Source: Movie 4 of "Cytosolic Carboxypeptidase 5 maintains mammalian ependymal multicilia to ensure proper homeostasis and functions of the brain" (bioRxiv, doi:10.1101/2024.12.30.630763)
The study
The authors ask what CCP5, an enzyme encoded by Agbl5 that removes glutamate side-chains from tubulin, does in the multiciliated ependymal cells lining the brain ventricles of mice. They compare wild-type mice with mice carrying engineered Agbl5 mutations.

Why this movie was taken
It is the wild-type control at postnatal day 15 (P15), filmed for comparison with Agbl5 mutant mice of the same age. The lateral ventricle wall was freshly dissected as a whole-mount and kept alive at 37 °C. Cilia are labelled with SiR-tubulin, a live dye for microtubules, shown in greyscale (brighter means more labelled tubulin). Single panel, spinning-disk confocal microscope with a 60× objective, 5 ms exposure at 100 frames per second. There are 50 frames, 10 ms apart; the printed clock runs from 0 to 490 ms. Scale bar 10 µm. Cell borders are not labelled.

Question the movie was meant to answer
How, if at all, do the cilia move in wild-type tissue at this age, and how do the directions of any movement compare within a group of cilia and between neighbouring cells?

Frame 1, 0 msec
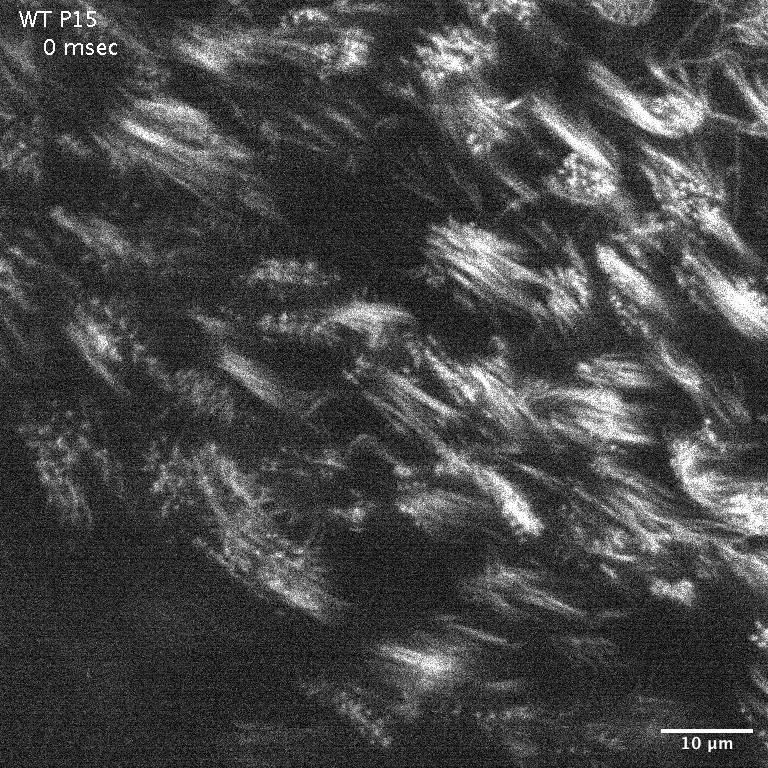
Ependymal cells line the brain ventricles, and each mature one carries a tuft of dozens of motile cilia that pushes cerebrospinal fluid along the wall. Each cilium is built on a microtubule axoneme anchored by a basal body; dynein motors slide the doublets to bend it, and glutamate chains on the tubulin are thought to tune those motors. CCP5 trims these chains at their branch point, so this wild-type tissue shows how cilia behave with the enzyme intact. For fluid to move, the cilia of one cell must beat together, and neighbouring cells must agree on direction, a polarity set by how basal bodies are oriented during the first postnatal weeks.

At P15 the wall already bears many well-grown tufts: SiR-tubulin marks bundles of axonemes roughly 10 µm long. Within most tufts the cilia lie nearly parallel, and many neighbouring tufts lean along a similar axis, which suggests shared polarity, although a few lie at other angles. Some bundles are straight and others hooked, probably caught at different points of a stroke. Granular patches are probably cilia cut end-on or near their bases, where the focal plane crosses the uneven wall. One instant cannot show beating or its direction; a shared lean gives only an axis.

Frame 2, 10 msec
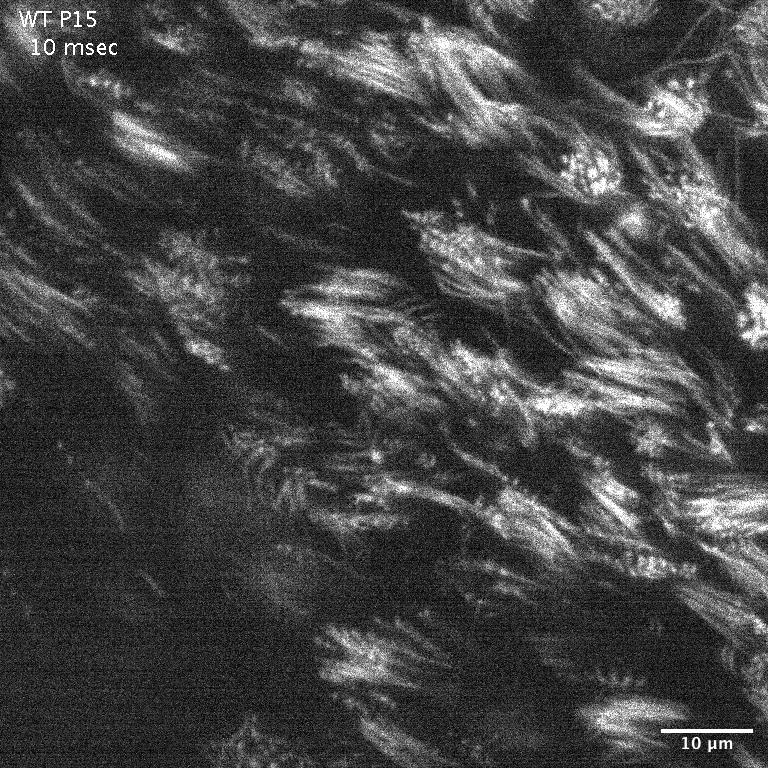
The cilia are beating, and fast enough that 10 ms is a sizeable part of a stroke. Nearly every tuft has a new shape: the sharply hooked bundle near the right edge is now a spread of nearly straight, parallel axonemes, while several tufts on the opposite side have faded or become diffuse, probably because their cilia swept out of the focal plane. Tissue drift cannot explain this, because two granular patches in the upper right stay in place while the bundles joined to them change. That supports reading such patches as cilia cut near their anchored bases.

Such rapid bending points to dynein-driven sliding of the doublets. Beats of tens of hertz are known from other ependymal preparations, but two frames cannot give a frequency here. Cilia within most tufts remain roughly parallel, as expected if they bend together, and many neighbours keep a similar axis. The displacements are too large to match individual cilia, so stroke direction and the phase between cells remain open.

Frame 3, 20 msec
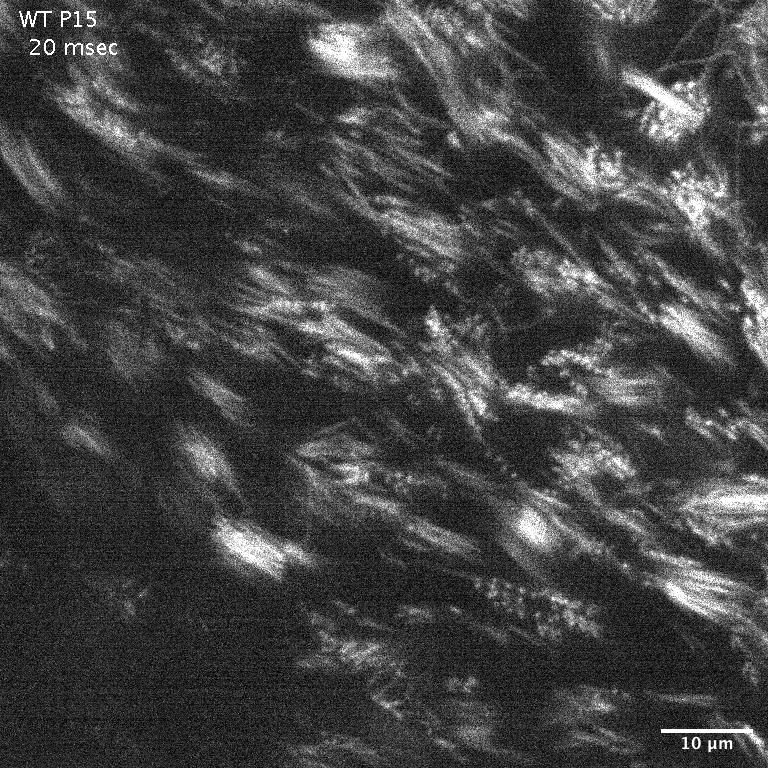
The tufts keep beating, and neighbouring cells are at different points of the stroke. Beside one another, a tuft that was a broad spread of long axonemes has shrunk to a short, diffuse bundle with a granular row beside it, while the fan at the right margin still lies extended and has changed much less. Probably the first has swung up toward the optical axis, so the focal plane now cuts its cilia crosswise, and the second is in a slower phase or near a turning point.

Several compact bundles have also appeared in the previously dim area, so some cells there do carry cilia, which were out of focus. Granular patches and a thin curved filament nearby hold their place, again ruling out drift. Within bundles the axonemes still move as a group, and most tufts, including the new ones, share roughly one oblique axis. So alignment of axis does not require identical timing, though stroke direction remains unresolved.

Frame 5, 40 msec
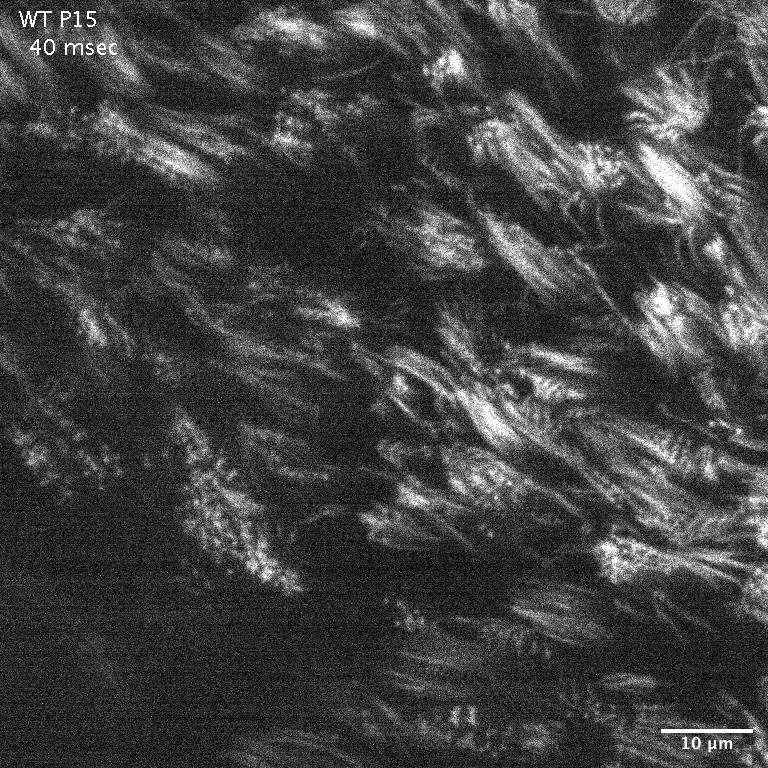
The tufts are cycling through their stroke at different moments: over these 20 ms some cells' cilia swing out of the focal plane while others sweep into it. The bright bundle at the margin of the dim area loses its long axonemes and is replaced by an elongated field of separate dots, probably the same tuft standing up and cut crosswise. Nearby, a round, foreshortened bundle opens into a hooked sheaf by 30 ms, then disperses into speckle.

The granular patch in the upper right keeps its place throughout: a straight bundle lies across it at 20 and 30 ms, and by 40 ms a fan of cilia opens from it. That fits a cluster of cilia cut near their anchored bases, so the focal plane probably passes closer to the cell surface there than in the dim area, where the dots come and go with the stroke.

Comb-like rows of evenly spaced cilia in other tufts suggest close coordination within a tuft. Most extended bundles still share the oblique axis, despite differing phases, but which way each cell's power stroke points remains unresolved.

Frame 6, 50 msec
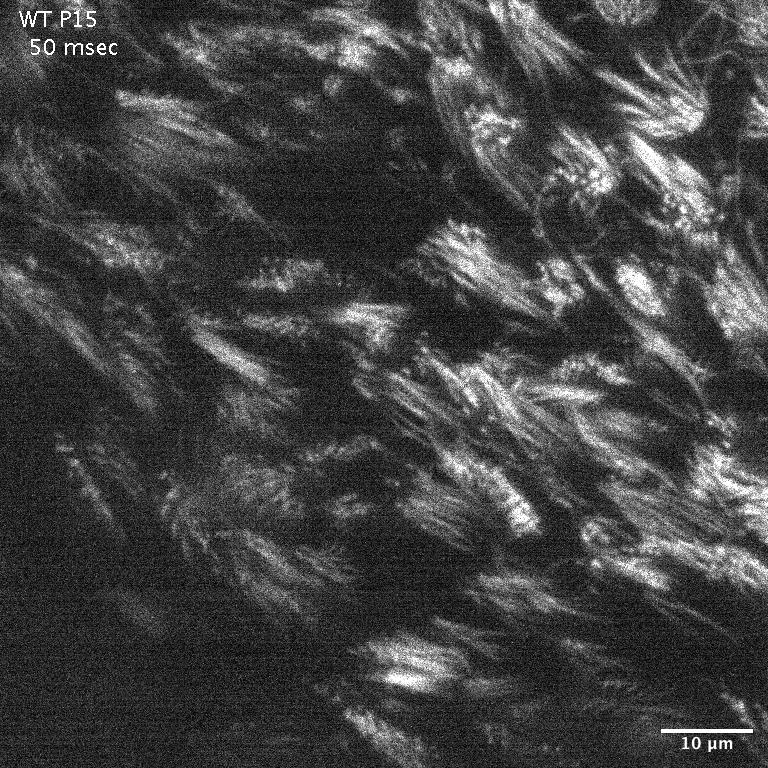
Within 10 ms, a whole tuft appears to go from upright to laid over, which shows how quickly its cilia bend together. The elongated field of dots at the margin of the dim area is replaced by a faint spread of long, roughly parallel axonemes, with curved cilia along one edge. This supports reading the dots as standing cilia cut crosswise. If these are the same cilia, tips about 10 µm from their bases moved at roughly 1 µm per ms, probably a fast part of the stroke.

Other cells are at different stages: a short, granular bundle near the centre lengthens into a sheaf, while the long bundle beside it gives way to a granular cluster. The upper-right fan changes more slowly, opening into curved fingers, so cilia within a tuft can diverge rather than stay strictly parallel. Most extended tufts still follow the oblique axis, but no complete cycle yet separates power from recovery strokes.

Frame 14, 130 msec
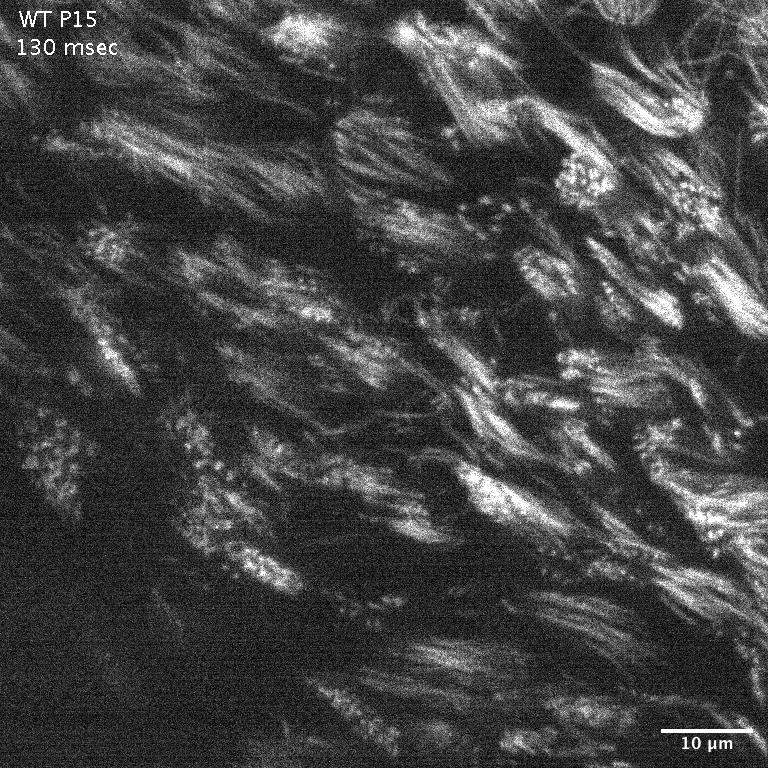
The tufts are repeating the same stroke, which gives a first estimate of beat frequency. Near the centre, a broad bundle and its compact oval neighbour come closest to their 50 ms shapes at 100 ms, and the bright bundle near the lower edge returns at the same time. One beat there takes about 50 ms, or 20 Hz, close to the median reported for cultured wild-type mouse ependymal cells (PMC10924229). The cup-shaped tuft in the upper right is slower: its 50 ms fan comes back only at 120 ms, about 14 Hz. That gap is larger than the 10 ms sampling, so cells probably do beat at different rates.

At the margin of the dim area, cilia form dots at 90 ms, a faint spread at 100 ms and dots again by 130 ms. This repeats the change from 40 to 50 ms, so the upright-to-laid-over swing looks like a regular, fast phase of the beat.

Neighbouring tufts still show different poses, yet most extended bundles keep the oblique axis. Aligned basal bodies probably set that axis, while each cell's beat timing can differ. Which half of the cycle is the power stroke remains unresolved.

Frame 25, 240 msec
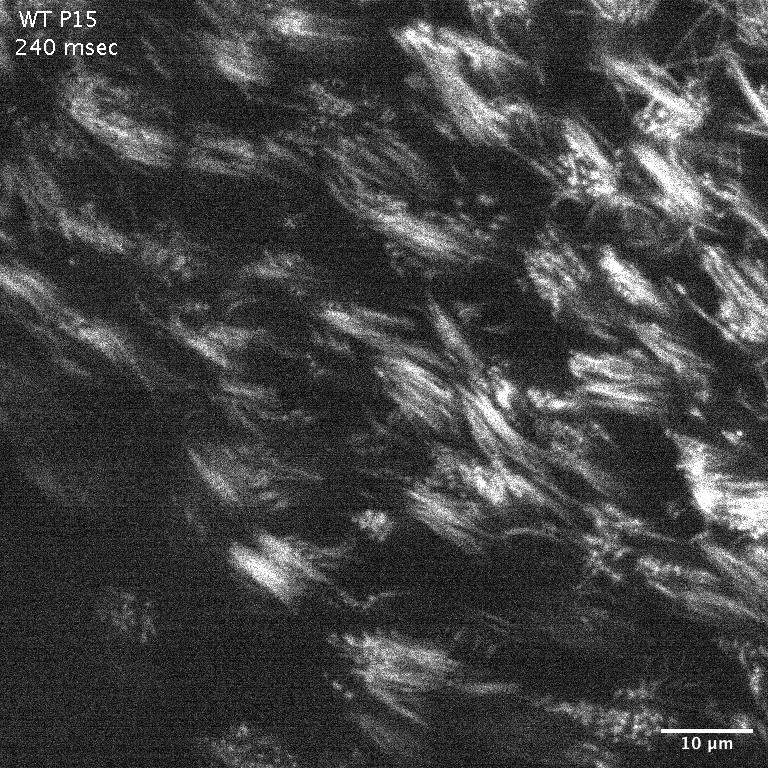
The tufts keep beating in place at a steady rhythm, and the longer record confirms that cells do not all run at the same speed. At the margin of the dim area, the standing cilia that formed an elongated field of dots at 130 ms form it again at 220 ms, then give way to compact, laid-over bundles by 240 ms. With the earlier returns at 40 and 90 ms, this fits a beat of about 45 ms, or 22 Hz. The long bundle near the centre regains its 130 ms pose at 180 and 230 ms, 50 ms or 20 Hz per beat. The cup-shaped tuft in the upper right still needs about 70 ms, so the rate falls from the dim side of the field toward the upper right.

Such differences make cells drift in and out of step, which could explain their mixed poses. Extended bundles still mostly share the oblique axis, as expected if stably anchored basal bodies set orientation independently of timing. The power-stroke direction remains unresolved.

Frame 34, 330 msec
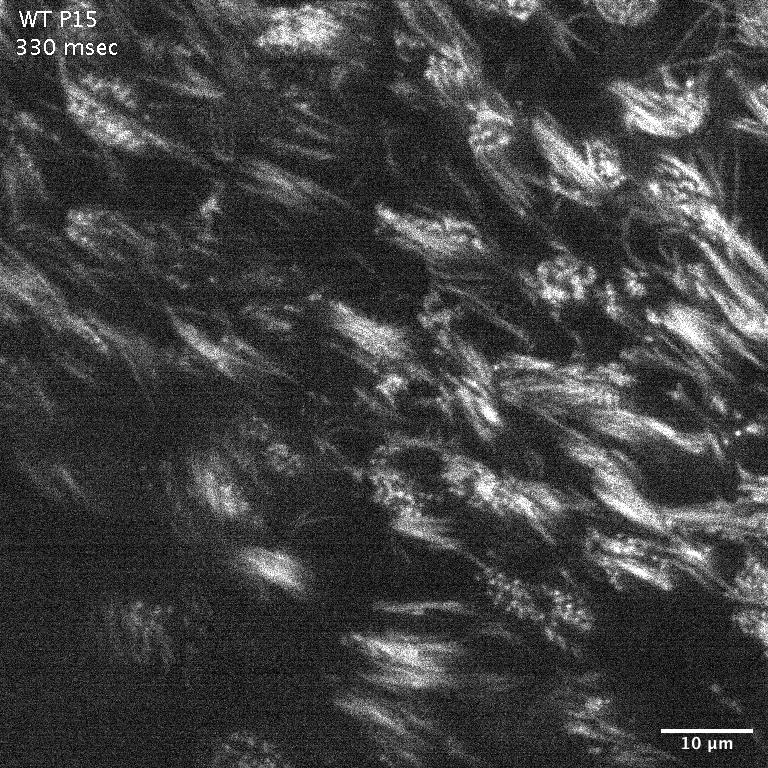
The tissue stays in the same beating state for about two more beats, and the record now better supports cells running at different rates. At the margin of the dim area, the compact laid-over bundle seen at 240 ms returns at 290 and again at 330 ms, about 45 ms per beat (22 Hz). The broad tuft near the lower edge repeats after 50 ms, while the bright mass at the right margin regains its 240 ms shape at 300 ms, about 60 ms or 17 Hz. The 10 ms sampling keeps these values approximate.

At 310 ms, several tufts around the dim area show their cilia as curved rows of dots or combs, so neighbours can pass through upright poses nearly together. Such local matching is probably helped by coupling through the fluid, but could be chance. Dotted fields also appear there at 280 ms, perhaps because cilia stand up on both strokes, so dots alone could overcount beats. The common oblique axis persists; power-stroke direction remains unresolved.

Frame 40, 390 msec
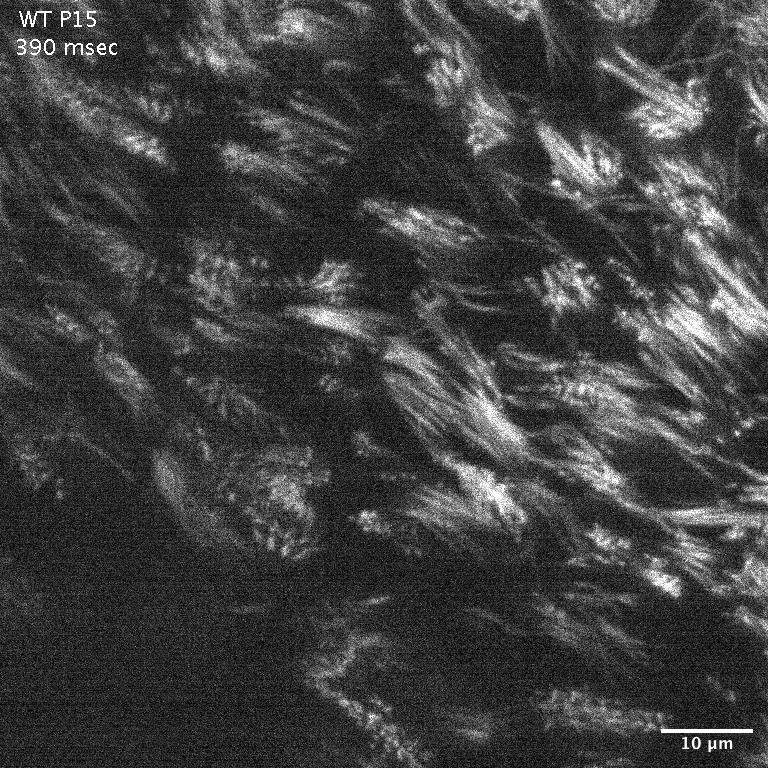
The cells keep beating at their own steady rates, with no sign of tiring or falling into a common rhythm. In the upper right, the round dotted cluster comes back near its 330 ms pose between 390 and 400 ms, about 60–65 ms per beat (16 Hz), whereas the cup-shaped tuft above it has not yet closed its cycle at 390 ms, as its slower 70 ms beat would predict. The compact bundle and long sheaf near the centre return after 50 ms. Near the lower edge, a row of dots seen at 350 ms reappears by 390 ms, nearer the faster rate.

At the right margin, a whole bundle bends sharply as a unit at 360 and 370 ms, then straightens by 380 ms. Its cilia probably carry a similar bend at the same time, perhaps coupled by fluid and shared anchoring.

When extended, that bundle lies roughly 20° off the common axis, while the tuft beside it stays close to that axis. Orientation thus seems to be a stable property of each cell, broadly but imperfectly matched between cells, probably reflecting basal-body alignment. Power-stroke direction is still unresolved.

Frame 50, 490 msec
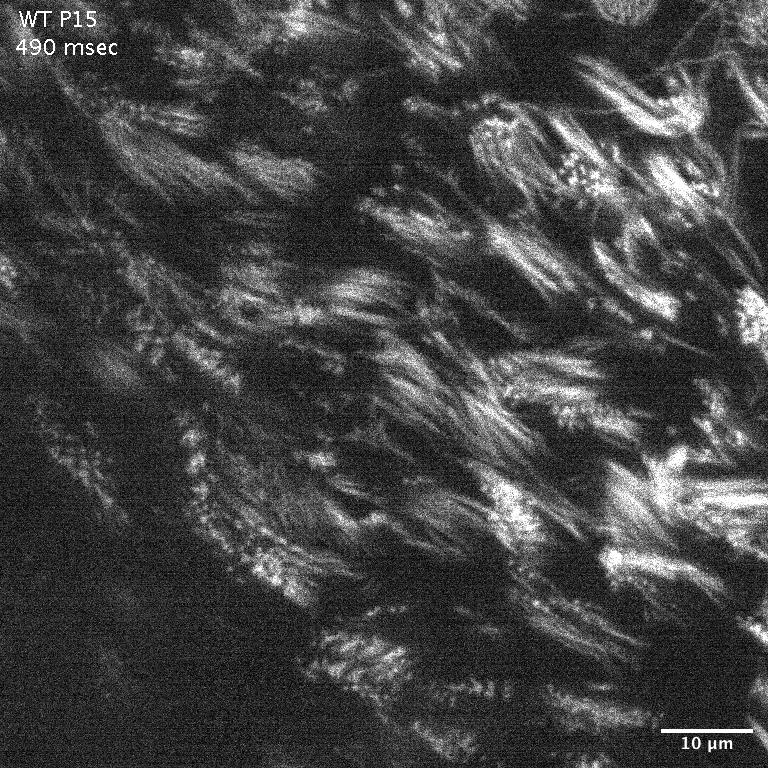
The cells keep beating to the end of the record, and their different rates now show directly. Over these 100 ms, the long sheaf and compact bundle near the centre regain their 390 ms poses at 440 and 490 ms, two beats at about 20 Hz. The round dotted cluster in the upper right returns only at 450–460 ms (about 16 Hz) and is out of step again by 490 ms. At the margin of the dim area, the granular oval recurs at 440 and 480 ms, each time opening into a curved row of dots, about 22 Hz.

Right of centre, one tuft lies extended at 440–460 ms, stands at 470 ms and is extended again by 490 ms, its cilia moving together. Near the right margin, adjacent bundles lie at clearly different angles, one repeatedly, so alignment is good within tufts but imperfect between cells.

Over the whole record, the labelled signal in most tufts advances along the shared axis in the same sense, toward the upper-left end, with the reverse sweep fainter or less tilted in several. The fans rooted in fixed dots in the upper right lie toward that end too. Matching basal-body polarity could explain this shared sense. Whether it marks the power stroke or a bend travelling from base to tip stays unresolved without flow tracers.

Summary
Ependymal cells at P15 in this wild-type wall carry tufts of cilia, probably bent by dynein sliding of axonemal doublets, that beat throughout the 490 ms. SiR-tubulin shows most tufts cycling in place between extended axonemes and fields of dots, best read as standing cilia cut crosswise. In the upper right some dots stay fixed while fans swing from them, so the focal plane probably passes near the bases there. Beats take about 45–70 ms. The rate falls gradually across the field, from about 22 Hz at the dim side through 20 Hz at the centre to 16–17 Hz at the right margin and 14–15 Hz in the upper right, and does not slow by 490 ms. Near the right margin, the kymograph shows a bright pulse about every 60 ms, which fits the rate there. Cilia within a tuft mostly bend together, while neighbouring tufts are often at different stages. Most extended bundles share one oblique axis throughout. Basal-body alignment probably sets that axis, since it persists despite differing timing. Coordinated beating would let the tissue move cerebrospinal fluid, but flow was not measured.

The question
The cilia beat rapidly and rhythmically, and the movie answers that part clearly: tufts change shape from 0 to 20 ms, and poses recur on each cell's own period. Within a group, cilia mostly lie parallel and swing together, as at 40–50 and 440–490 ms, although some fan apart. Neighbouring cells broadly share a beating axis (0, 130, 330 and 490 ms), with exceptions near the right margin (360–390 and 490 ms). The sense of motion along it also looks largely shared: at about three quarters of the sites measured, the signal advances toward the same, upper-left end of the axis, where random timing would give half. That supports a common direction between cells, but it does not say whether this sweep is the power stroke or a bend running from base to tip. The CCP5 requirement cannot be judged from this control alone.

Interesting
First, beat rate grades across the wall, by roughly 8 Hz over some 80 µm, instead of varying at random from cell to cell. Confidence that the rates differ is high, because the same pattern appears in both halves of the record and the focal plane should not change a cilium's frequency. Uneven beat rates across a field are known from other lateral-wall preparations (PMC11870595). The gradient could reflect maturation, motor regulation or local load. Mapping the same cells at several ages or in medium of raised viscosity would separate these.

Second, different rates with one axis suggest that orientation and timing are set separately. Cells 50 µm apart cannot stay in step, so lasting phase-locking could only be local. Confidence is moderate; border labelling and longer records would show whether adjacent cells lock for a few beats.

Third, the stroke looks asymmetric in the focal plane. Near the lower edge and in the upper left, the forward signal sweeps several micrometres in about 10–15 ms, while its return is fainter or rises almost at once along the tuft. Cilia may return bent and outside the plane. Confidence is low to moderate, because 10 ms sampling gives about five frames per beat, and a similar measurement in the P45 wild-type movie gave a weaker shared sense. Fast volumetric imaging with tracer beads could identify the power stroke.

